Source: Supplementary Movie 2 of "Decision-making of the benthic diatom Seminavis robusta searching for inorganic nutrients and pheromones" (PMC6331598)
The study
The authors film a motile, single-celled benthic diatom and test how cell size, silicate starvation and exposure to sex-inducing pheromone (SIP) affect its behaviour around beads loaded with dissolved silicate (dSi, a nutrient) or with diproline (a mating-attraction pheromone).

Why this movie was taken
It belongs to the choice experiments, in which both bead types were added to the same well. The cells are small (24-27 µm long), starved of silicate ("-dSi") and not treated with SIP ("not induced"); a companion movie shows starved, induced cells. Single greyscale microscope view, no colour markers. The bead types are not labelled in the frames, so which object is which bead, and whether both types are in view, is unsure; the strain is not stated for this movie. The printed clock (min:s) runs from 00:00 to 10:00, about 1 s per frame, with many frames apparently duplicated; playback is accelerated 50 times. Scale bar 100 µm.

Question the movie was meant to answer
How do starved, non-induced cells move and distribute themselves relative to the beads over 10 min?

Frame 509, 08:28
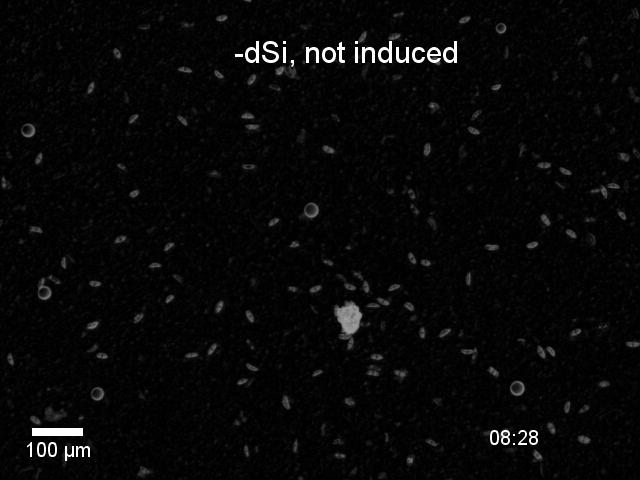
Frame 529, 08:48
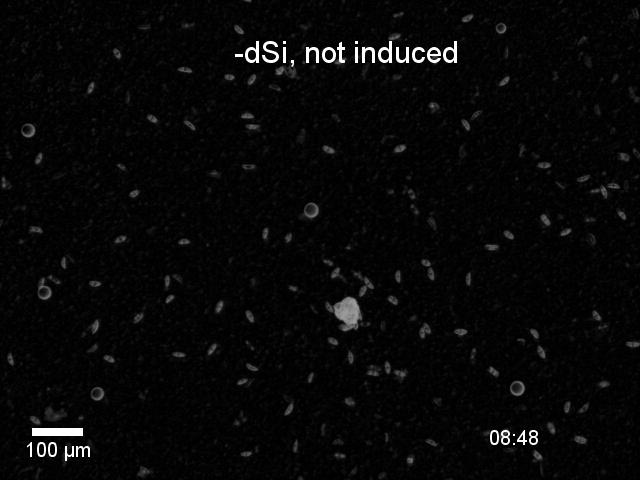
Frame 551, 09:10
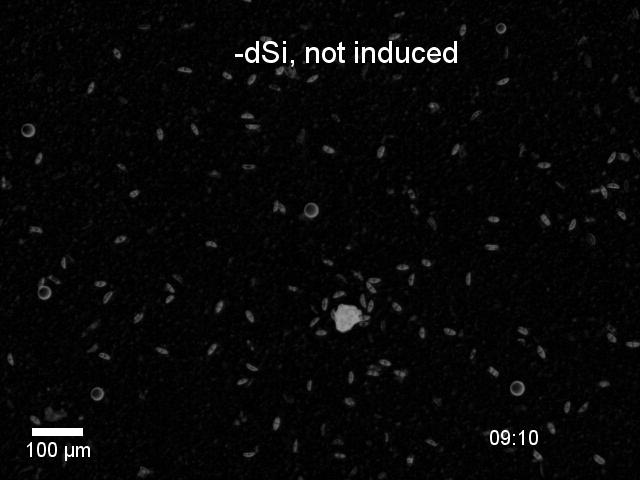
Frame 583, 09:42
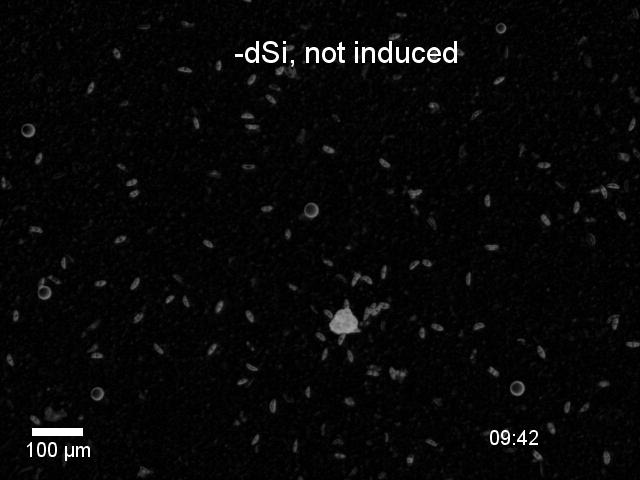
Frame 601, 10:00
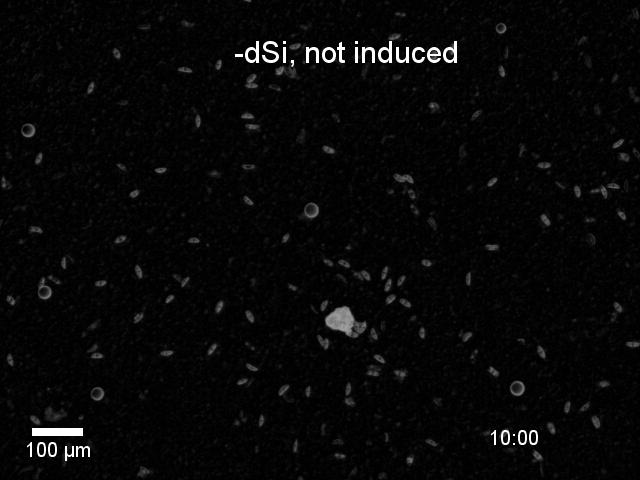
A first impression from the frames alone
Late halo is lopsided and sits near where the mass began, not around where it is now. At 10:00 most nearby cells lie on the upper and right side of the mass and very few on the left. The mass has meanwhile moved roughly 60 µm down and left. By eye, the centre of the halo cells is close to the starting position of the mass. A small-molecule gradient should re-form around a moved source within seconds to tens of seconds, so a symmetric response does not easily explain this. Inferences to separate: the crowd pushes the mass away from itself; the cells lag behind it; mucilage or settled material left at the old site holds them; or weak flow skews the solute plume.

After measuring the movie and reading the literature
Lopsided diatom halo cannot be told from chance
Late in this one film, more moving diatoms sit above and to the right of a displaced silicate bead than to its left, near where the bead began, but only 15 of 24 tracked cells lie on that side and the skew cannot be told from chance.

First, what is missing: no bead was moved on purpose, no tracer marks flow, no stain shows mucilage, and there is one bead in one movie. The cause cannot be tested.

Starved, non-induced Seminavis gather round a bright lump, the silicate bead by the legend and Fig. 2A. The first reader saw that by 10 min the crowd lay up and right of the bead, near the bead's starting place.

The sight is real. The bead ends 58 µm down and left with no frame drift. With resting cells removed, 4.7 cells per frame lie upper right against 1.4-2.0 in each other quadrant. The density peak is 9 µm from the start and 54 µm from the bead, and was nearer the start in the preceding epoch too. These count for the reader.

They do not establish a displaced halo. Only 15 of 24 tracks, and 5 of 10 long ones, are on the start side; the offset toward the start gives p=0.087. Skew in any direction gives p=0.48. Bootstrap intervals for the two distances overlap widely. Using a window centred on the bead, the crowd is nearer the bead; centred midway, nearer the start. Stronger skews pointed lower left and upper left earlier, and at frames 241-361 the crowd sat 25-35 µm left of the start. It was not fixed there throughout.

Solute re-forms over tens of micrometres in seconds (inference from D), as the reader argued. Cells are slower: a median 31 µm in 30 s. Lag is therefore plausible, but the follow test is mixed: after the largest jump 9 of 11 cells moved along its direction, yet just 5 of 11 ended nearer the bead.

The crowd does not push the bead away from itself on this evidence: 5 of the 20 largest steps pointed away from the crowd, and velocity is unrelated to crowd side. The bead does move more when cells are close, with contacts visible, so jostling or pulling remains likely but confounded with time. Diatom pushing is known in another species. Landed rings stayed put, giving no support for flow.

In Movie 1, a crowded pheromone bead moved with its crowd, an unmatched comparison. Figs 1, 2, S1 and S2 plot accumulation or speed, not halo direction or bead motion.

A start-centred halo would have been detected less than half the time. The idea is unsupported, not disproved. Chance, with or without lag, is the best account, about 70%.

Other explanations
1. Crowd pushes the bead away from itself, 5%. The test came out against it: only 5 of the 20 largest steps pointed away from the crowd, and 7 of 17 away from cells within 45 µm; bead velocity and crowd vector are uncorrelated at lags within 60 s (|r|≤0.09). Contact may still jostle or pull the bead: median step 0.59 µm/2 s with no cell near, 2.08 with two, with touching cells in checks. Time is a confounder, and cells merging with the mask can shift the centroid toward them.
2. Mucilage, residue or cell memory at the old site, 10%. For: the late density peak. Against: the crowd was left of the start at frames 241-361; 15 of 24 tracks only. No mucilage stain, so untested.
3. Flow skews the plume, 5%. Two landed ring beads end within about 2 µm (weak template score for one) and there is no frame drift. Adherent rings do not rule out slow flow; no tracers.
4. Detection or resting-cell effect, 10%. Dropping resting cells cuts upper-left density from 3.4 to 1.4 per frame, so part of the lopsidedness depends on this choice; cells merged with the mass are missed.

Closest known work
Nearest: PMC4742965 (opened at passages). Same species, dSi-loaded alox beads and accumulation; D=1e-5 cm²/s, about 460 s to steady state over 672 µm, no angular orientation at reversals. Left over here: only an unproven lopsidedness round a displaced bead.
PMC6460271 (opened at passages): phosphate beads, radial bins only.
PMC10547550 (opened at passages): another, non-photosynthetic diatom pushes other cells (about 800 pN) and glides faster on EPS trails; no attractant bead in the passages read.
PMC11962607 (opened at passages): Seminavis gliding and dispersal.
PMC4726125 (opened at bead passages): not relevant.

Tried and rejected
Drift (none), repeated frames (none among the kept every-second frames), resting cells in or out, three window centres, density peak from two starts, track bootstrap, undirected and start-directed rotation tests, velocity correlation, contact versus step size, direction of the 20 largest steps, post-jump follow test, ring stability, power simulation. First Movie 1 ring tracking hopped onto cells and was discarded; ring filter used. Mass path length (593 µm) is not trusted because touching cells shift its centroid; the 58 µm net move is. In the first version I understated that both density searches reach one peak near the start, and gave slightly wrong distances; both are corrected here.

